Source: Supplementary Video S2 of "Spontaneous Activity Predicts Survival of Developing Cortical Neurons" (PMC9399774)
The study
The authors grow primary cortical neurons from newborn C57BL/6 mice on microelectrode arrays and follow the same cells at day in vitro (DIV) 9, 12 and 15, combining electrical recording with live imaging, to ask how spontaneous activity relates to whether individual neurons survive or die.

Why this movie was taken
It is the DIV 12 calcium recording from the longitudinal series; the title card says so. No drug treatment is indicated. Neurons were transduced at DIV 1 with an AAV carrying GCaMP6s and nuclear dTomato under the hSyn1 promoter. Only the green GCaMP6s channel (brighter when calcium rises) is seen in the frames provided. The regularly spaced dark discs are electrode tips, 30 µm wide and 100 µm apart. Single panel, widefield, 10x objective, sampled at 2 Hz; the printed clock runs from 0.0 to 299.5 s. Title text overlies the opening. Scale bar 100 µm.

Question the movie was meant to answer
Which neurons in the field change in calcium signal at this age, how often, and how are the changes related in time between cells?

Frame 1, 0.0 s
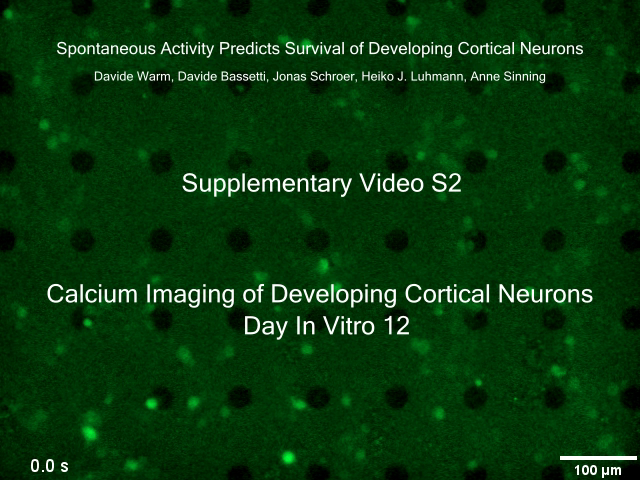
These are cortical neurons from a newborn mouse, twelve days into rebuilding a network on an electrode array. At this age, such cultures are known to contain mostly glutamatergic neurons with a GABAergic minority, linked by young synapses and usually accompanied by glia. A neuron that fires admits calcium through voltage-gated channels, and strong glutamatergic input adds entry through NMDA receptors. Recurrent excitation can recruit many cells into a shared burst, which ends as synapses depress, inhibition acts and hyperpolarizing currents build. Calcium also carries activity to the nucleus, where it can support survival genes, hence the interest in each cell's activity history.

GCaMP6s reports these calcium rises only in transduced neurons, because hSyn1 restricts expression. It decays slowly, and sampling at 2 Hz blurs individual spikes, so a transient will probably reflect a burst or spike train.

At the start, the network looks quiet or between events: scattered somata glow faintly between the electrodes, a handful are clearly brighter, and no field-wide rise is evident. One frame cannot say whether those bright neurons are firing, express more sensor, or hold high resting calcium, as a stressed cell might. The diffuse glow between somata probably combines fine neurites with out-of-focus light. Changes over time must separate these possibilities.

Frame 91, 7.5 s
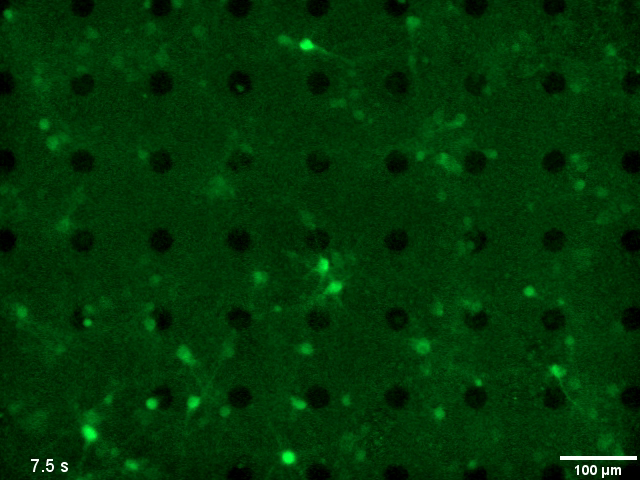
The network has entered a shared burst: neurons scattered across several hundred micrometres raised their calcium together. A lower-left neuron had already fired alone at about 4.0 s, with only a slight rise in the neuron at the bottom edge, and cleared by 6.0 s. By 7.0 s it was rising again, now with a neuron near the top and lower-left and lower-right cells, and by 7.5 s GCaMP6s is also bright in the central pair. Such spread within about 1.5 s fits recurrent synaptic excitation better than independent firing, though one event cannot exclude coincidence. The early lower-left cell could be intrinsically active, but its solo firing at 4.0 s recruited almost nobody, so its spikes alone did not suffice.

The signal also fills processes, including a halo of short, probably dendritic branches around the central pair and long neurites from the top and lower-right cells. Back-propagating spikes opening calcium channels, plus NMDA-receptor entry, probably explain this.

Recruitment is partial. Many faint somata barely change, and some small, round bright cells beside electrodes stay steady, so their initial brightness probably reflects sensor level or high resting calcium rather than firing. Weakly firing cells could still be missed.

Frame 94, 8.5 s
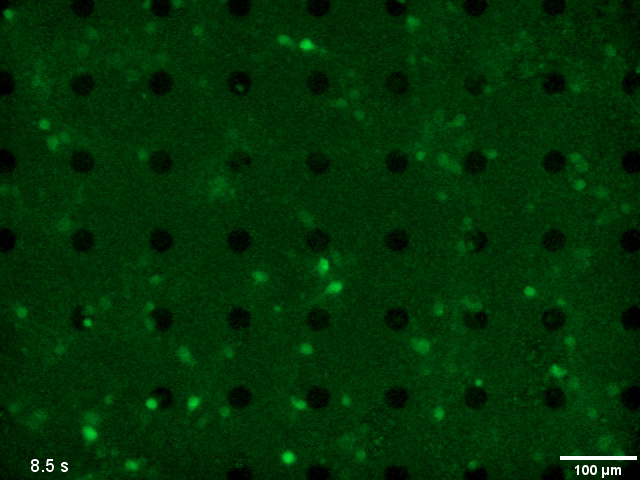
The burst is ending, and the recruited neurons are clearing their calcium together. Within 1 s, GCaMP6s has dimmed in the central pair, the lower-left cells and the lower-right neuron. This shared fall suggests that the common drive stopped, rather than each cell finishing on its own schedule, although the frames cannot show whether synaptic depression, inhibition or hyperpolarizing currents stopped it.

Neurites lose their signal before the cell bodies. The branches around the central pair and the long processes of the top and lower-right neurons have almost vanished, while their somata stay fairly bright. Thin processes have much membrane for little volume, so calcium pumps and Na⁺/Ca²⁺ exchangers probably empty them sooner. They also start dim, so they may simply sink into the background first. The slow sensor probably prolongs the somatic glow beyond the firing itself.

The small round cell beside a lower-left electrode barely changes, again suggesting that it did not join.

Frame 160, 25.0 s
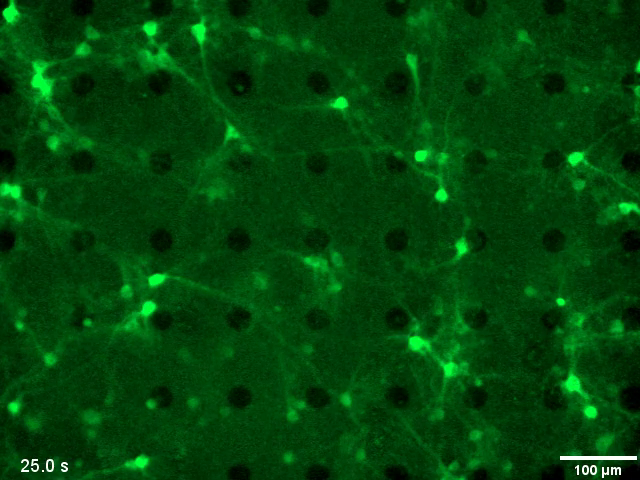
After more than ten seconds of quiet, the network has fired a second, far larger burst with largely different members, and it ignited in two steps. The field was still dim at 22.5 s. By 23.5 s a first wave had lit: an upper-left corner neuron, the branched neuron left of centre, two neurons in the upper right half and corner neurons at lower left and lower right, all with bright long neurites. By 25.0 s most other burst members had joined, including the rest of the upper-left cluster and the chain down the right half, while the branched neuron was already dimming.

A step of about 1 to 1.5 s is much longer than a synaptic delay, so the first cells probably had to build up recurrent excitation before the wider group reached threshold. Many of these neurons were faint or nearly invisible before; they were quiet, not incapable of firing, since GCaMP6s is dim at low resting calcium.

Several first-burst neurons, including the top cell and those at lower left, stay dim, and the central pair rises only slightly, beside a more active neighbour. Lingering afterhyperpolarization or depressed synapses could hold them back, or the culture may contain partly separate subnetworks; only further bursts can tell. The small round cell beside the lower-left electrode again fails to respond.

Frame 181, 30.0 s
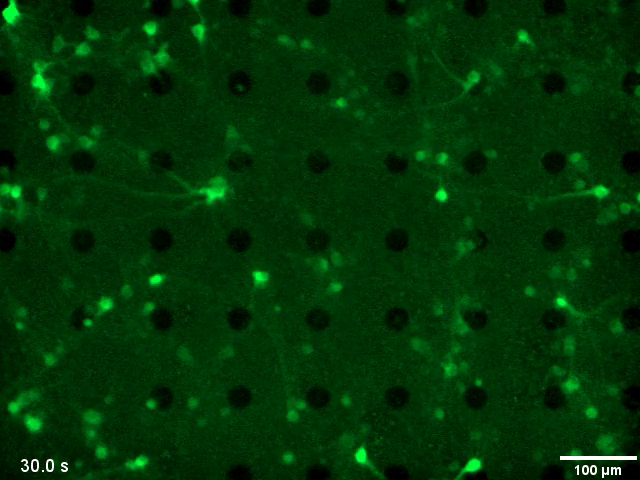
The network did not simply fall silent: the large burst faded, rekindled in part, and gave way to neurons that fired on their own schedules. By 26.5 s most burst members had dimmed, yet several neurons that had missed it, including a right-hand cell with a long process, were now strongly lit. Around 28.0 s, upper-left and left-hand neurons brightened again along their neurites, whereas the brightest lower-right burst cell kept falling. The branched neuron left of centre, which had been among the first to fire at 23.5 s and had then dimmed, fired again by 29.5 s, as the others faded.

The rekindling probably reflects residual excitation reigniting part of the circuit while other cells stayed refractory. Since the branched neuron fired both first and last, being late is not a fixed trait; it probably recovered in time to respond to excitation still circulating. The cells that fired only late could be released from inhibition, be slow to reach threshold, or belong to another subnetwork.

One compact cell beside a right-hand electrode now appears to fill a process, so steady brightness earlier need not mean an inactive cell, unless a second neuron overlaps it. The lower-left round cell still does not respond.

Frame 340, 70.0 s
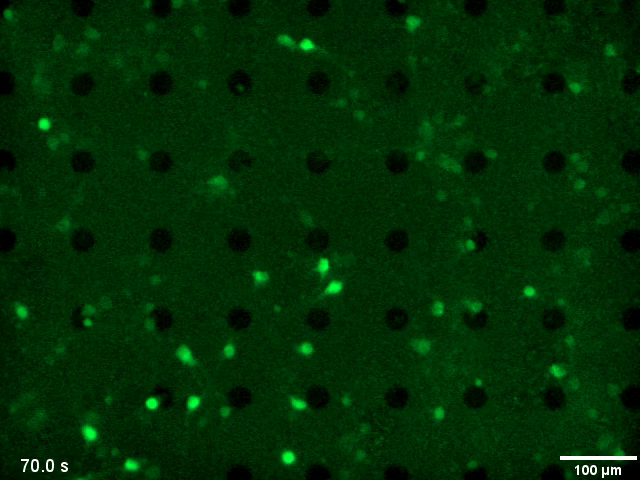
The network fired one more large burst and then switched to a different ensemble, which is now bursting rhythmically. At 34.0 s, only 9 s after the previous burst, the upper-left cluster, right-hand chain and left-hand neurons lit up again, followed by 35.5 s by the branched neuron and the upper-left corner. The field was dim by 37.0 s.

From 38.5 s the central pair, the two adjoining upper neurons and many lower-half cells took over. They fired together about nine times by 68.5 s, every 3 to 4 s. Neurites filled with each pulse and went dark between, while somata stayed partly bright, probably because calcium and the slow sensor had not recovered before the next pulse. A regular cadence of seconds suggests that each burst ends by short-lived depression or afterhyperpolarization and restarts once this wears off.

The upper-left cluster, the right-hand late firer and the branched neuron stay silent throughout; a compact neuron abutting the branched one pulses instead. Their absence from so many events favours partly separate, more strongly interconnected subnetworks.

Recruitment varies: a lower-left neuron was faint at 43.5 s and grew brighter with successive pulses, strongest around 58.0 s, perhaps drawn over threshold by strengthening drive. The tiny round cell touching it stayed steady.

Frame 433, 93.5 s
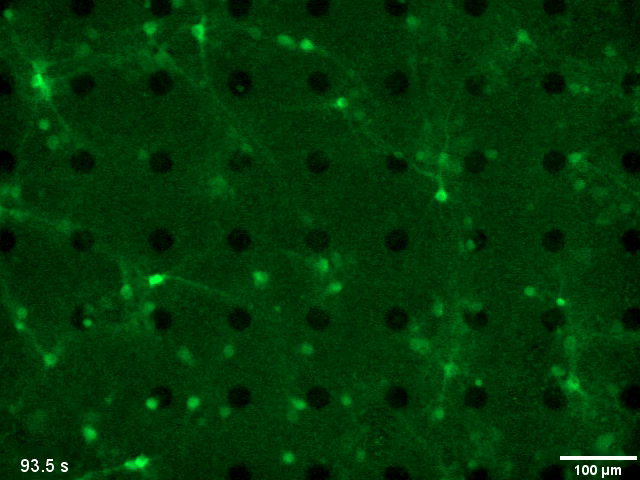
The lower-half ensemble has wound down and the quiet subnetwork has fired again. From 70.0 s the ensemble's pulses weakened and grew less frequent: they came at about 72, 75, 78 and 80.5 s, then only at 86.5 and 92.5 s, and the last was weak outside the upper pair and a few lower-left cells. Gradually deepening synaptic depression or afterhyperpolarization probably slowed it.

At 93.5 s, one second after that last pulse, the upper-left cluster, the right-hand chain and neurons near the left edge have risen together along their neurites. Most of these cells belonged to the bursts at 25.0 and 34.0 s, while most of the lower-half ensemble is not rising with them. This repeated segregation strengthens the case for partly separate subnetworks. The group waited about 60 s this time but only 9 s before, so slow recovery alone does not set its timing; it may need a chance push, and the preceding weak pulse could have supplied one, though such pulses also pass without igniting it.

A round upper-left cell pulsed with the ensemble and dimmed by 85 s, so unlike the steady one beside the lower-left electrode, it clears calcium. Round shape alone does not mark an unresponsive neuron.

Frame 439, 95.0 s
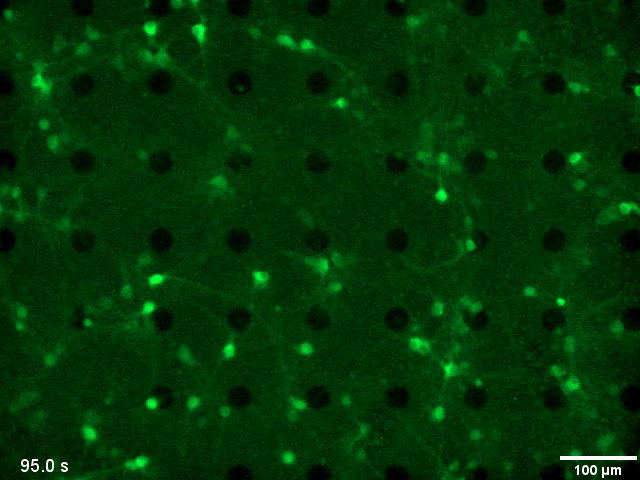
The burst has peaked and is already ending, with a small delayed echo in the other ensemble. By 94.0 s the upper-left cluster and its neurites had brightened further, and calcium had risen strongly in a neuron beside a left-hand electrode, a right-hand neuron with a long process, and the lower-right chain. By 95.0 s these neurites are fading.

Several lower-half neurons, still dim at 94.0 s, have now brightened about one second late, so the two groups are not sealed off from each other. The echo is weak, though: the ensemble as a whole reaches about a third of its size in the strongest pulses around 58 s, and the upper pair is dimmer than it was at 92.5 s. Weak excitatory links between groups could draw these cells in. Alternatively, the ensemble is simply producing its own next small pulse, about 2.5 s after the last one.

The branched neuron and the upper-left corner neuron, which fired first at 23.5 s and again at 35.5 s, stay silent this time, as does the right-hand late firer. The burst is also short, about 2 to 3 s, without rekindling. Those cells may normally help prolong a burst, or may simply need a longer burst to be recruited.

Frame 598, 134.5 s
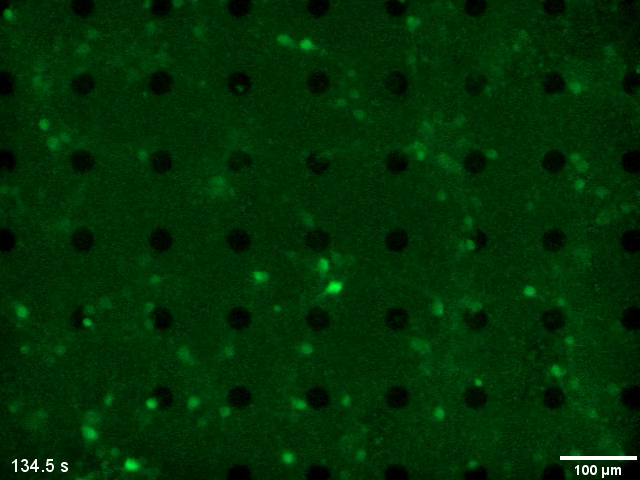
The network has fired a large burst in one group and then a small event in the other, which is now decaying. After 95.5 s most neurons cleared their calcium, with weak lower-half pulses near 99, 103.5 and 109 s, and the field stayed dim until 121 s.

At 122.5 s the upper-left cluster, left-hand neurons and part of the right-hand chain burst again along their neurites. By 124.0 to 125.0 s activity had passed to the upper-left corner, the branched neuron, an elongated right-hand neuron and the lower corners. Several of these had led the burst at 23.5 s and now follow, so the order of recruitment can reverse. Whichever cells are nearest threshold probably start it. Some lower-right members did not join, and the field was dim by 128.0 s.

At 131.5 s a small subset of the lower-half ensemble fired: the lower cell of the central pair with its branches, a neuron to its upper right with long fine processes, and, more weakly, the upper partner and the upper pair. At 134.5 s only the lower central soma remains bright. This is the slow tail of that shared event, not solitary firing, and its persistence suggests this cell fired hardest or clears calcium slowly.

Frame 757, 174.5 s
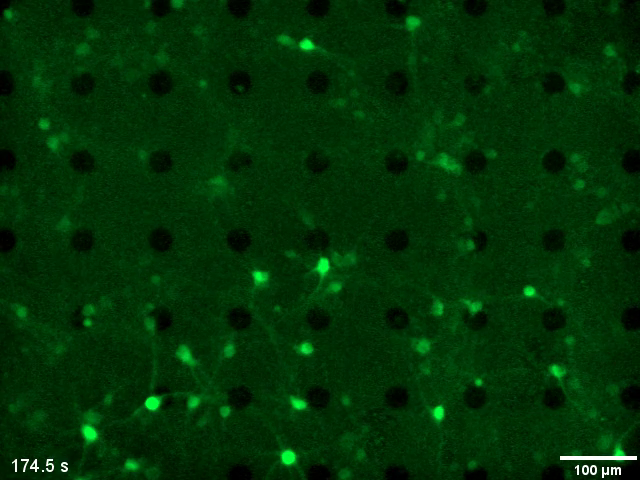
The lower-half ensemble has returned to strong rhythmic bursting after about 40 s of weak, growing pulses. Small shared events came near 139, 142, 146, 150 and 152 s, and at 158.0 s about two thirds of the ensemble fired, including both central neurons, the upper pair's right cell and the top neuron. The lower central cell therefore kept firing with its group.

From about 150 to 168 s two lower-left neurons, one beside an electrode, and a round one at the bottom edge no longer returned to their former dim level between pulses. They probably fired more continuously, although accumulated calcium could contribute. By 170 s full pulses resumed, and at 174.5 s these cells are among the brightest, joined by many lower-half neurons with calcium filling their neurites. Sustained firing in a few cells may help push the ensemble toward threshold, but preceding the bursts does not prove they start them.

The upper-left cluster stays quiet, so the two groups need not burst together. At 162.5 s a lower-right corner neuron from the large-burst group fired briefly with its process, and almost nobody followed. The central pair has changed roles: its upper cell is now bright and the lower weak, probably because their inputs or excitability differ from earlier.

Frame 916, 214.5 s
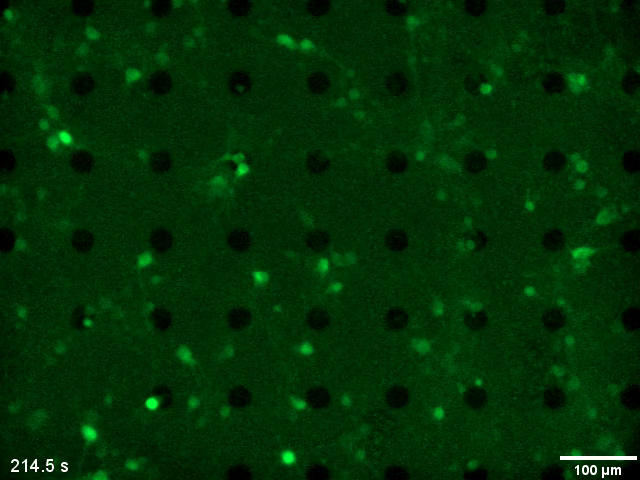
The network is handing activity over to a third set of neurons. The lower-half ensemble kept pulsing about every 3 s from 174.5 to 203 s, filling neurites each time, so the long-lasting somatic brightness reflects repeated bursts rather than one slow transient. Its pulses then weakened; after one at 209.0 s most members dimmed, though a round neuron beside a lower-left electrode, one of those elevated before 174.5 s, stays bright.

At 204.0 s a few different neurons brightened, and at 210.0 s this set fired strongly with its processes: a neuron just below the upper-left cluster, small cells at the electrode beside the branched neuron, an upper-right cell and cells near the right edge. They fired again at 213.0 s and are fading at 214.5 s. The upper-left cluster, the left-edge burst neuron, the branched neuron and the right-hand late firer are all silent, so this is neither the large-burst group nor its late firers. These cells had been dim or only weakly active before, so they probably form a separate subnetwork, released from inhibition or newly over threshold as the larger ensemble tires.

The lower central cell fired once at 178.5 s and was quiet afterwards while its neighbours kept pulsing, so it has probably lost drive or excitability.

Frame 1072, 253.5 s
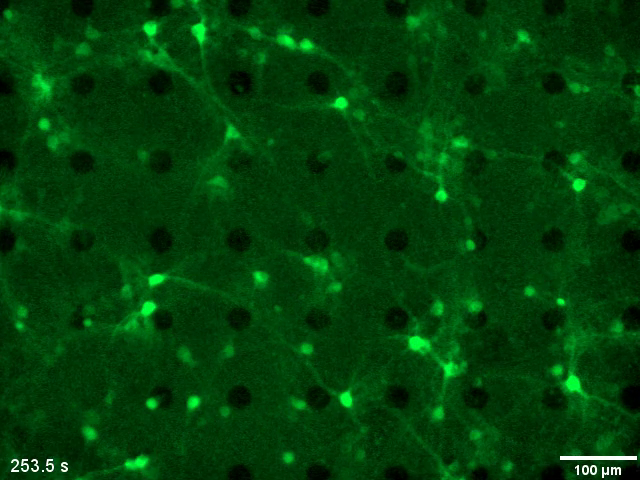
Another large burst has now engaged neurons that stayed dim while the lower-half ensemble fired. The third set fired once more at 216.0 s and cleared by about 219 s, as the lower-half ensemble resumed. That ensemble pulsed near 219, 222, 226.5, 232, 235, 241.5 and 247 s, with 226.5 s the strongest and neurites filling each time; the spacing, about 3 to 7 s, was looser than earlier, perhaps because recovery between bursts had slowed. A weaker pulse at 252.0 s lit the upper pair and the round upper-left cell.

By 253.0 s the upper-left and left-hand neurons had begun to rise, and at 253.5 s they shine with a right-hand chain and several lower neurons along long dendrites. The groups are intermingled: at lower right, the neuron bright at 247.0 s faded as its immediate neighbour lit up. Selective synaptic wiring probably defines membership better than distance does.

This burst follows a lower-half pulse by about a second, as at 93.5 s. Ensemble firing may help ignite the rested group, or inhibition between them may have lifted, but most such pulses pass without a large burst, so this could also be coincidence.

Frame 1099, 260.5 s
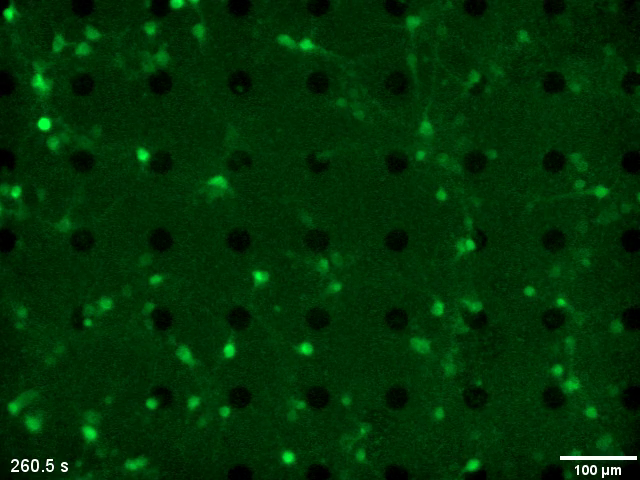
The large burst did not end cleanly: it passed to neurons that had missed its start, flared again in part, and then subsided. At 254.5 s the neuron just below the upper-left cluster, part of the set active around 213 s, joined briefly, so that set is not fully separate. By 255.0 s the first long dendrites were fading while the upper-left and lower corner cells rose. At 256.0 s the branched neuron left of centre and an elongated right-hand neuron filled with calcium, and half a second later left-hand and right-hand burst members refilled their processes. A neuron beside a left-hand electrode followed by 257.5 s, and the right-hand cell with the long process by 259.0 s.

This resembles the aftermath of the earlier large bursts, but the order is loose. The branched and corner neurons led at 23.5 s, followed at 124 s and follow again here, and the right-hand cell, which fired before the branched neuron's second discharge at 29.5 s, now fires after it. That argues against a fixed relay. Each cell probably fires when residual excitation outlasts its own inhibition or afterhyperpolarization.

By 260.5 s most neurites are dark. The round upper-left cell, bright since 252.0 s, remains high, probably still firing or clearing calcium slowly.

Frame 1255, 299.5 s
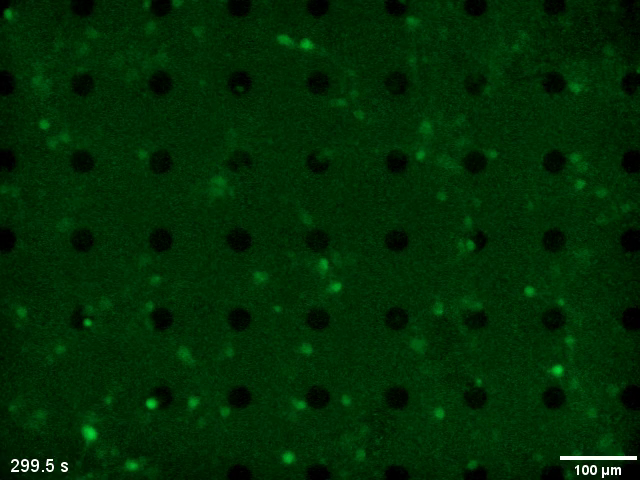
The network fired one more large burst inside a continuing lower-half rhythm, and that rhythm is now fading out. After 260.5 s the lower-half ensemble, the upper pair and the top neuron pulsed near 261, 263.5 and 265.5 s. At 266.5 s upper-left, left-hand and right-hand neurons burst along their dendrites, 13 s after the previous large burst. This one was brief: the branched and upper-left corner neurons stayed out, no late firing followed, and its members dimmed by about 269 s. Bursts without those cells have been short before, at 94 s, so their recruitment may prolong the activity, or may merely mark a stronger burst. The right-hand late firer stayed dim while close neighbours lit up, again dissociating proximity from co-firing.

The lower-half ensemble then resumed at about 270 and 272.5 s and pulsed at 277.5 and 282 s, with weak pulses near 288 and 294 s. By 299.5 s the field is dim. The rhythm weakened gradually instead of stopping at once, probably as synaptic depression and afterhyperpolarization accumulated.

A lower-left and a lower-right neuron stay relatively bright, perhaps still firing or clearing slowly. The tiny round cell beside the lower-left electrode never visibly responded; whether it is silent, stressed or dying needs later follow-up.

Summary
These cultured cortical neurons form a network that alternates between rhythmic pulses in one ensemble and occasional large bursts in another. Firing admits calcium, which GCaMP6s reports in somata and, during strong events, along neurites. Recurrent excitation probably recruits the cells; depression, afterhyperpolarization or inhibition probably ends each burst.

A small burst at 7.5 s was followed by a much larger one, which ignited in two steps at 23.5 and 25.0 s, rekindled at 28 s and recurred at 34.0 s. A lower-half ensemble, joined by the upper pair, then pulsed every 3 to 4 s from about 39 to 81 s and weakened. Large bursts came at 94.0 and 122.5 s, with small lower-half events between and after. The ensemble strengthened again from about 158 s, pulsed every 3 s until 203 s, and continued more loosely to 252 s. A third set fired at 204.0, 210.0, 213.0 and 216.0 s. Large bursts at 253.5 and 266.5 s interrupted the ensemble, whose pulses faded by 299.5 s.

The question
Many neurons across the field change calcium, in overlapping groups. The large-burst group, including upper-left cells and a right-hand chain, fired six times (25.0, 34.0, 94.0, 122.5, 253.5, 266.5 s), at intervals of 9 to 131 s. The lower-half ensemble fired roughly fifty times, typically 3 to 5 s apart, its small pulses being hardest to count. A third, small set fired mainly between 204 and 216 s. Activity within groups is tightly correlated (about 0.7 to 0.8), but between the lower-half and large-burst groups it is close to zero. The branched, corner and other satellite cells joined four of the large bursts, leading at 23.5 s but following at 35.5, 124 and 256 s. Some samples between the kept frames were not seen, and 2 Hz hides spike order. The movie alone cannot link activity to survival, although in other work neurons with bursts and high calcium were less likely to die (PMC10239391).

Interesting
First, intermingled neighbours belong to different ensembles (25.0 versus 58.0 s, 210.0 s, 247.0 to 253.5 s): pairs closer than 40 µm share a group hardly more often than pairs in general (39 against 36%). This could mean selective wiring or mutual inhibition. I am fairly sure of the segregation, unsure of the cause. Paired patch recordings, single-cell optogenetic stimulation and GABA-A receptor block would test it.

Second, large bursts that recruited the branched and corner neurons lasted longest (about 4 to 8 s at 25.0, 34.0, 122.5 and 253.5 s), while those without them lasted 2 to 3 s (94.0 and 266.5 s). These cells could sustain bursts, or could merely be reached only by stronger ones. Their changing order argues against a fixed leader, although consistent burst leaders are described in other cortical cultures (PMC3704672). Confidence is moderate, from six bursts. Silencing these cells would separate the options.

Third, the tiny round cell beside a lower-left electrode stayed steady throughout, while its touching neighbour pulsed. It is only about 8 to 9 µm across, and in the companion recordings of this field no comparable bright body is seen there at DIV 9 or DIV 15, although the neighbour persists. A dying cell, or a bright remnant of one, is therefore likely, but drifting debris is possible. I am confident of its steadiness and later absence, not its identity. Nuclear dTomato across days, caspase labelling and a KCl challenge would tell.

